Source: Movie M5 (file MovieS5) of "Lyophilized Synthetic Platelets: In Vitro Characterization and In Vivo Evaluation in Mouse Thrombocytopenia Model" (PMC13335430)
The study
The authors make liposome-based synthetic platelet nanoparticles carrying three peptides (binding von Willebrand factor, collagen and activated platelets), freeze-dry them, and test their properties in human plasma and blood and in mice with low platelet counts.

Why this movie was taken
It belongs to a set of four microfluidic flow experiments in human plasma: normal platelet count, low platelet count, and low count plus fresh or freeze-dried particles. From the numbering, this is the normal-count reference: platelet-rich plasma adjusted to 200,000 platelets per µL, with no particles added. Platelets are labelled with Calcein AM (green). The BioFlux channel is coated with fibrillar type I collagen and blocked with BSA; unlabelled soluble von Willebrand factor is added to the plasma. Plasma flows at high shear (60 dyn/cm²) for 10 min during live fluorescence imaging. Single panel. In the other conditions particles are red (Cy5). Frame interval, scale and flow direction are not given.

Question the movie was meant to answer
How does the green platelet signal on the collagen-coated channel surface change over time under flow, and how is it distributed?

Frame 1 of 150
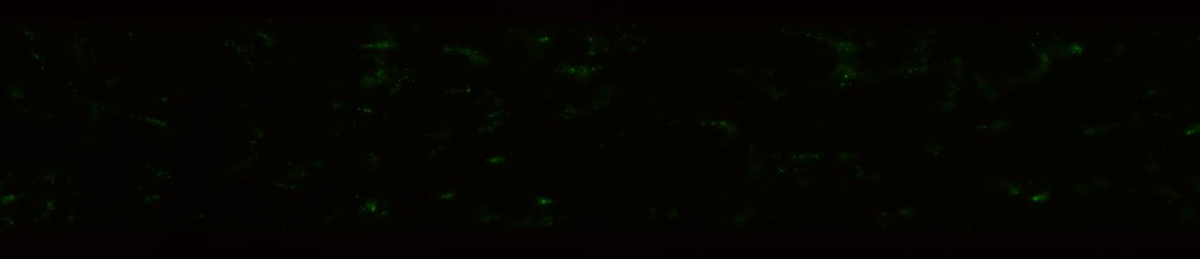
Platelets in this channel meet an artificial wound: fibrillar collagen coats the wall, BSA blocks the gaps, and plasma carrying 200,000 platelets per µL flows over it at 60 dyn/cm². At such shear, other work shows that collagen alone catches platelets poorly. Soluble von Willebrand factor first binds the fibres and is stretched by flow, exposing sites that platelet GPIb grabs through fast, reversible bonds. The slowed platelets can then engage collagen through GPVI and α2β1, activate αIIbβ3, hold firmly and recruit more platelets. Calcein, trapped inside intact platelets after esterase cleavage, reports where they accumulate, but not whether they are activated. With no particles added, the movie probes how well a normal count builds deposits by itself.

Adhesion has already begun: platelets occupy scattered small points and larger patches along the channel, with most of the surface still bare. The faint signal suggests thin deposits, perhaps single platelets and small clusters. Many patches are elongated along the channel and a few run obliquely or branch, so platelets are probably following collagen fibres, with flow also drawing deposits out lengthwise. One frame cannot separate firmly held platelets from those translocating or passing.

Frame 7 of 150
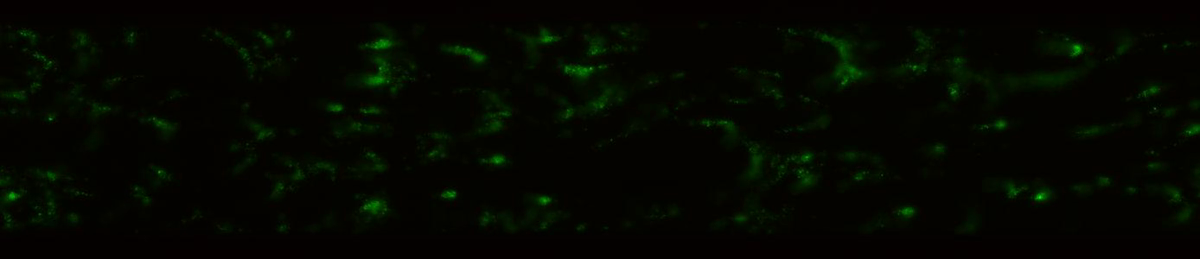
Platelets are now building on the sites they had already seeded. Nearly every early deposit stays in place and its calcein signal strengthens steadily, as expected if firmly held platelets capture others from the plasma. Known work suggests how: activated αIIbβ3 binds VWF and fibrinogen between platelets, while released ADP and thromboxane recruit more. Calcein cannot confirm that here. Fresh small points also fill in around and between deposits, so first contact with the wall continues alongside growth. Some points rearrange between frames, consistent with brief tethering or translocation, though individual platelets cannot be tracked. The large bare areas persist, so capture probably depends on where collagen and bound VWF lie.

One curved, hazy strand abruptly straightens along the channel while the bright deposit at its end stays put. Probably one attachment gave way and flow swung the strand lengthwise. This suggests a flexible platelet string, perhaps carried on VWF or a loose collagen fibre and partly lifted off the wall.

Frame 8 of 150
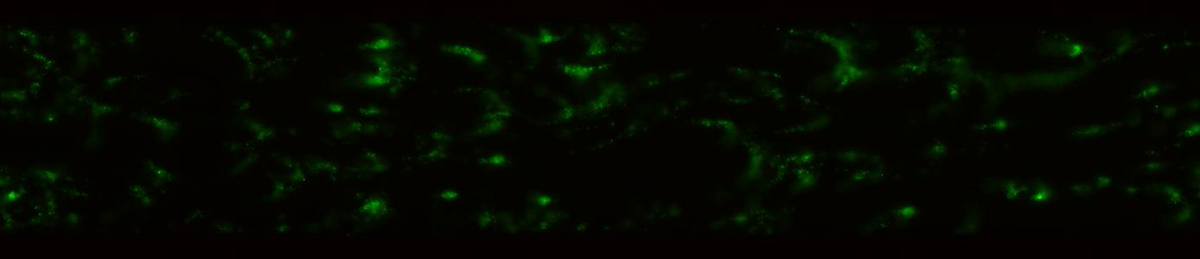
Platelet deposits hold their positions over this single step while total calcein signal rises by about a tenth, the same small increment as in the steps before it, so growth is a steady accumulation rather than a burst. The larger patches keep their outlines under high shear and none visibly breaks away, which fits firm attachment, probably through αIIbβ3 and collagen receptors rather than GPIb tethering alone. The finer points are less constant: a few brighten or appear along a faint line of platelets and beside an existing cluster, while others fade. That is compatible with platelets arriving, letting go or shifting along VWF, but over one interval it is close to normal frame-to-frame flicker.

The hazy strand that had swung round stays stretched lengthwise, so it remains anchored at least at one end. A very faint link now seems to run from its free tip toward the bright deposit, too dim to tell whether platelets have joined the two. The bare areas stay essentially empty, which still favours capture limited to collagen-VWF sites.

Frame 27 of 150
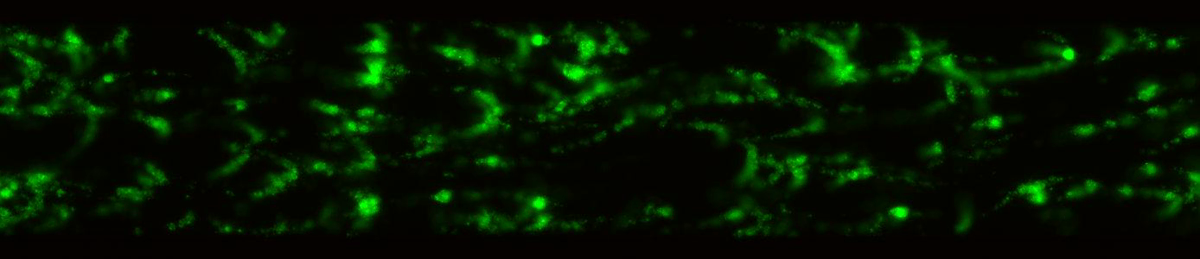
Platelet deposition has moved from scattered adhesion to sustained thrombus growth, and the thrombi have begun to retract together. Nearly every seeded site keeps gaining calcein signal, and many granular patches merge into denser masses, so platelets accumulate faster than shear removes them, probably because those already held present VWF and active αIIbβ3 to the next arrivals. Platelets also fill in beaded, curved lines, probably along collagen fibres or VWF strands, while the large central gap stays nearly empty.

About 95% of tracked deposits creep the same way along the channel, typically by 3% of the channel width but some by nearly 10%. Because a few hardly move, this is not drift of the field. Flow drag on yielding bonds or actomyosin contraction toward anchors could do it; trailing platelets drawing in toward several heads favours contraction.

The hazy strand's tip hooks back to the bright deposit, and the hook tightens into a nearly straight bridge, consistent with tension between two anchors. Near one channel edge, a hazy clump with a trailing tail abruptly folds onto its neighbour, leaving a compact mass with beaded arms, as if one attachment failed.

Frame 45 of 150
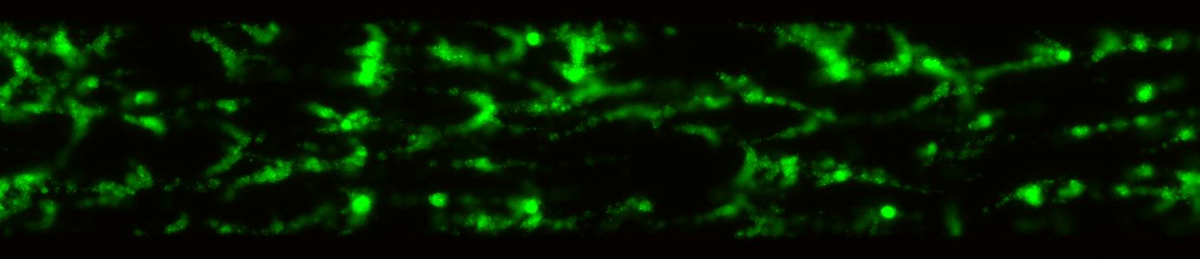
The whole platelet network is now retracting while it grows. About 95% of tracked deposits creep the same way along the channel, typically by about 4% of its width and in some cases by a tenth, while a few large masses hardly move, so the field itself is not drifting. Beaded platelet trails draw in toward the compact heads they follow. That pattern favours platelets pulling on one another by actomyosin through αIIbβ3, although flow drag on yielding attachments could contribute.

Total calcein signal rises by about a third over the interval. Separate platelet grains blend into smoother, denser masses, as expected if new arrivals stack over the first layer and platelets pack together; taller, out-of-focus deposits would also look smoother. Beaded lines become more continuous cords, and some now link neighbouring aggregates, while the large central gap stays almost empty: growth still favours surfaces that already carry platelets.

The strand keeps its two anchors and becomes narrower and brighter along most of its length, with little change in its total signal. It is therefore more likely tautening, packing or coming into focus than gaining many platelets, although fresh grains do gather at its end beside the bright deposit.

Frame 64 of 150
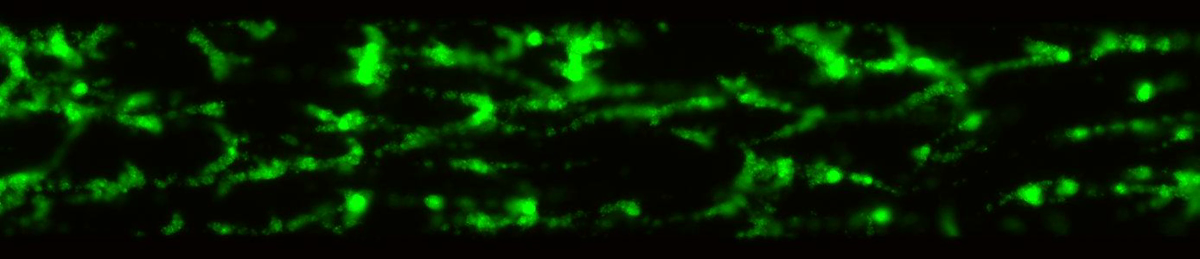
Platelet thrombi are compacting locally while overall growth slows but continues: total calcein signal and the area covered by platelets each rise by roughly a seventh. The clearest compaction is a loose, elongated deposit that gathers into a small, bright, rounded ball: its dense head shifts into its own hazy tail. The neighbouring branched aggregate likewise draws its arms into a denser node. Calcein becomes concentrated as the outline shrinks, so packing probably contributes alongside new arrivals. Platelet actomyosin pulling through αIIbβ3 would do this, although deposits coming into focus could look similar.

The shared creep along the channel persists but is losing speed: about three quarters of tracked deposits still move the same way, typically by 2% of the channel width, roughly half as far as in the previous interval, while others now hold. Slowing of this kind fits a network coming under tension against its firm anchors. Flow drag remains possible because flow direction is unknown.

Faint rows of platelets persist or strengthen beside the ball, so capture continues, yet the large central gap stays nearly empty. The bridging strand keeps both anchors, and no large thrombus visibly detaches.

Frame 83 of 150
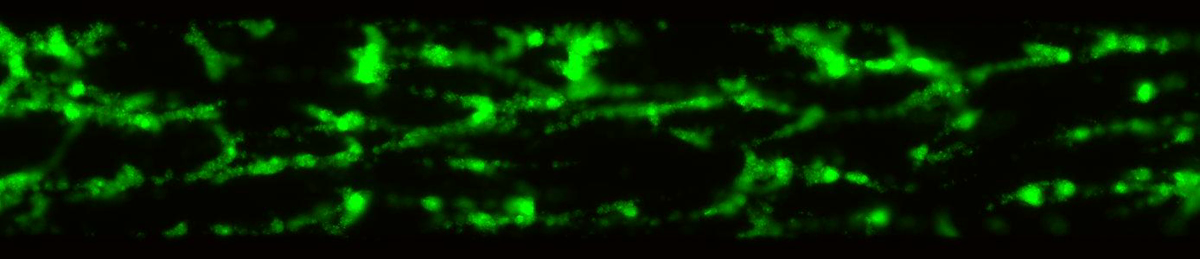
Platelets are now mainly joining thrombi that already exist, with only modest change elsewhere. Beside one dense aggregate, a sparse, broken row of platelets first becomes a thin link and then thickens steadily into a granular cord reaching the neighbouring deposit. Its grain suggests separate platelets being added, probably captured by VWF or fibrinogen held on platelets already there, rather than one aggregate stretching to meet the other. A parallel cord also becomes more continuous, yet the bare spaces on either side stay dark, so capture remains confined to adhesive tracks.

Attachment is not equally firm everywhere. One small deposit near the channel edge shifts sideways early on, then settles into line with a row of platelets, probably by pivoting on a yielding anchor. A few compact aggregates creep slightly, as before, and the beaded tail beside one shortens, through either retraction or platelet loss. The large thrombi hold their places and brighten little, suggesting that their growth is slowing, although very bright signal may hide further thickening.

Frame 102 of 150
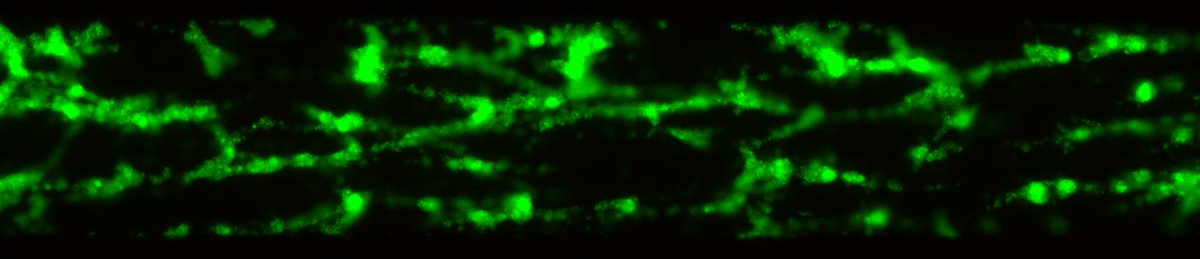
Platelets are now thickening the cords between thrombi while the largest masses barely change, so growth continues mainly along connections already laid down. The clearest gain is beside a dense aggregate near one end of the field. There, a narrow granular cord widens and brightens steadily, merging with a hazy patch that had lain beside it, and separate grains appear at a nearby junction. This fits single platelets stacking onto held ones, probably through VWF, fibrinogen and αIIbβ3, although contraction may also draw neighbouring deposits together.

The faint strand joining a round aggregate to this junction becomes straighter and better defined, consistent with rising tension or tighter packing. Elsewhere, a sparse, beaded row fills in toward a neighbouring aggregate, showing that new links still form. Near the opposite end, one of two compact aggregates creeps slightly toward its partner, by flow drag or contraction. The central gap stays nearly empty, and no large thrombus detaches.

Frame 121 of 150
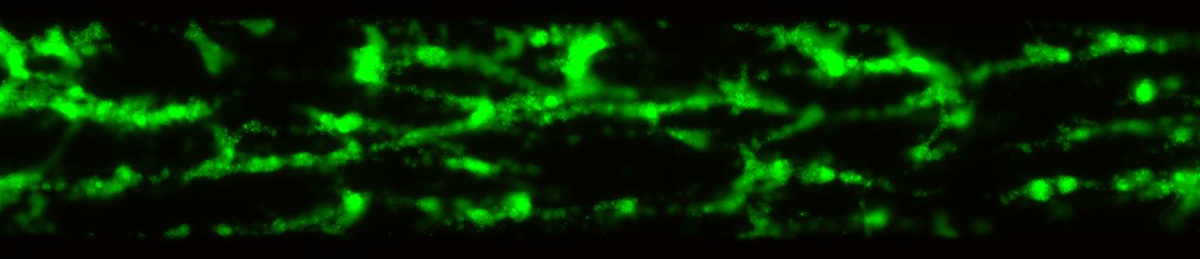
Platelet thrombi are now mostly consolidating in place, with slow local growth. The clearest change is in a thick cord near one end of the field. Its outer half gains calcein signal gradually, and neighbouring lumps blend into one dense core while the cord hardly widens. Its tip draws back very slightly, so tighter packing, probably by actomyosin pulling through αIIbβ3, may add to the brightening. Thickening upward or a focus change could look similar.

The same cord is still capturing platelets: fine grains collect along one flank near the tip and become a small granular tuft. Probably these are fresh arrivals held by VWF or fibrinogen on the thrombus surface, though calcein cannot show their activation state.

Elsewhere, the network is nearly stable. One of the two paired compact aggregates creeps slightly further toward its partner, but the large masses hold and none detaches under shear. The central gap stays nearly empty, so late growth still reinforces existing deposits rather than covering new wall.

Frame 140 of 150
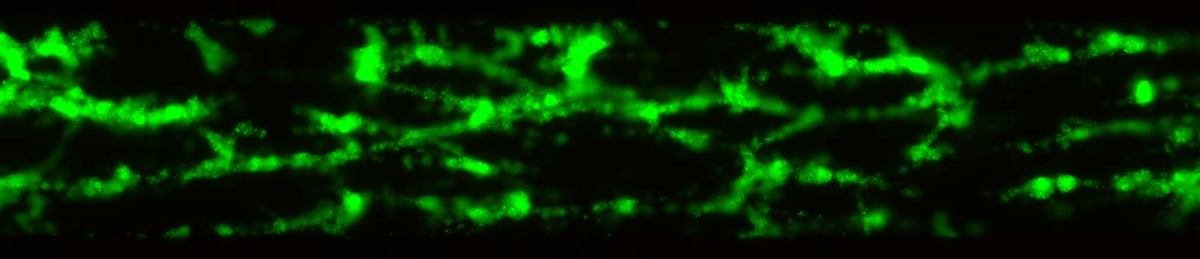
The thrombus network is still under mechanical load although its growth has nearly stopped. Beside the cord tip that gained a granular tuft, a forked platelet branch first holds its position while its beaded side arm slowly draws in and gathers into a tighter cluster. The main arm then swings abruptly toward the cord tip, pivoting on its base, and stays there as a straighter, tapered spike.

A slow build-up followed by a jump and a hold suggests that contracting platelets, probably pulling by actomyosin through αIIbβ3, loaded an attachment until it gave way. An unlabelled VWF or collagen link to the cord may have pulled the arm across. Flow drag after a bond broke is the main alternative, since flow direction is unknown.

The base of the branch and the large thrombi hold and brighten little, and the central gap remains nearly empty. Adhesion is therefore stable overall, with local attachments still yielding.

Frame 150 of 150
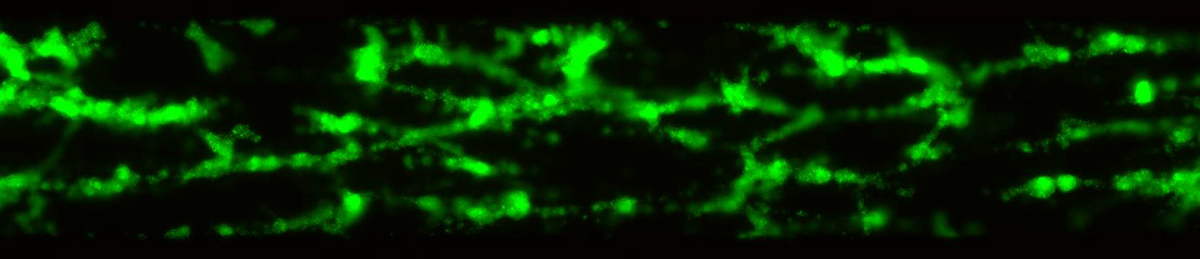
The platelet network ends the recording on a plateau: the large thrombi, cords and paired compact aggregates hold their places with no net gain in calcein signal, and none detaches. The total dips by about 1%, too little to tell platelet loss from dye bleaching or leakage. Platelets in the broken row leading to a neighbouring tuft flicker or rearrange slightly, without clear net growth.

The one persistent change is a faint, hazy deposit beside the paired aggregates, which stays put at first, then slips within a few frames along the channel and away from them while the pair holds. It moves the opposite way to the earlier shared creep of the thrombi. A dim strand links it to the next aggregates along the channel, so it is probably a loosely tethered platelet clump, perhaps out of focus above the wall, that swung when an attachment gave way, carried by flow or pulled by the strand.

At a normal count, then, platelets alone built a branched, shear-resistant network, probably following collagen-VWF tracks. The central gap stays bare apart from a few small hazy deposits at its margin, so growth came mainly from reinforcing and linking seeded sites rather than covering the wall evenly.

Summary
In plasma at high shear, platelets probably attach where collagen holds flow-stretched VWF; other work assigns first capture to VWF and GPIb and stable adhesion to α2β1 and GPVI [PMC6600290]. No frame interval is given; if the 150 frames span the 10-minute run, each is about 4 s.

At frame 1, platelets already sat in dim, scattered points and elongated patches. By frame 27 (about 1.8 min) these sites had brightened and merged into granular thrombi with beaded rows between them. From about frame 8 to frame 64 (about 0.5–4.3 min), nearly all deposits also crept the same way along the channel, by unequal amounts, while trailing platelets drew in and some loose deposits gathered into dense balls, probably by platelet contraction. The creep had mostly died away by frame 83: net displacement was then typically a tenth of the channel width. From frames 83 to 121 (about 5.5–8 min), platelets mainly reinforced cords and added a few links, while the largest masses brightened little. Growth was near plateau by frame 140 and flat by frame 150. One branch swung abruptly and a loose clump slipped, but no large thrombus visibly detached. Calcein shows where platelets are, not whether they are activated.

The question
Platelet signal rises from sparse and dim (frame 1) to about half its final level by frame 27 and three quarters by frame 64, then more slowly to a plateau by about frame 140. Area above a fixed brightness level grows from about 17% of the channel at frame 27 to 33% at frame 140. Its distribution is patchy: bright thrombi joined by cords running mostly along the channel, with some oblique branches and persistent bare areas, including the large central gap.

The movie answers time course and pattern clearly, in relative units only. About 1% of the frame is saturated at the end, so the brightest thrombi could hide late thickening; thrombus height, flow direction and real timing are unknown. It cannot show that collagen or VWF, both unlabelled, sets the pattern. Its role as the normal-count reference is inferred from numbering, but the companion movies fit: this one shows no rising particle signal, and Movie S6, probably the low count alone, ends with far sparser platelets.

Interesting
First, almost the whole network retracted in one direction, then stopped, and a forked branch tightened before its arm jumped (around frame 133). Unequal displacement, with a few fixed deposits, rules out field drift. Movie S6 shows the same creep, while single platelets stream out of its held heads the opposite way. Flow therefore probably runs against the creep, so contraction toward upstream anchors is the better guess than drag. Confidence is high for the movement, moderate for contraction and low for the cause of the jump. Known flow direction and low-dose blebbistatin would test this; high doses also impair adhesion under flow [PMC10877441].

Second, a curved strand straightened (frame 7), later bridged two deposits (frame 27) and then narrowed and brightened with little change in total signal (frame 45). It may be a VWF or loose collagen tether pulled taut by platelets. Confidence is moderate for bridging and low for composition. Labelled VWF and collagen, confocal imaging and ADAMTS13 would test this.

Third, growth slowed while bare wall remained. Adhesive sites may be limiting, but bleaching, platelet depletion or saturation of the brightest masses could contribute. Confidence is low to moderate. Unsaturated imaging, a collagen map and fresh labelled plasma late in the run would distinguish these.

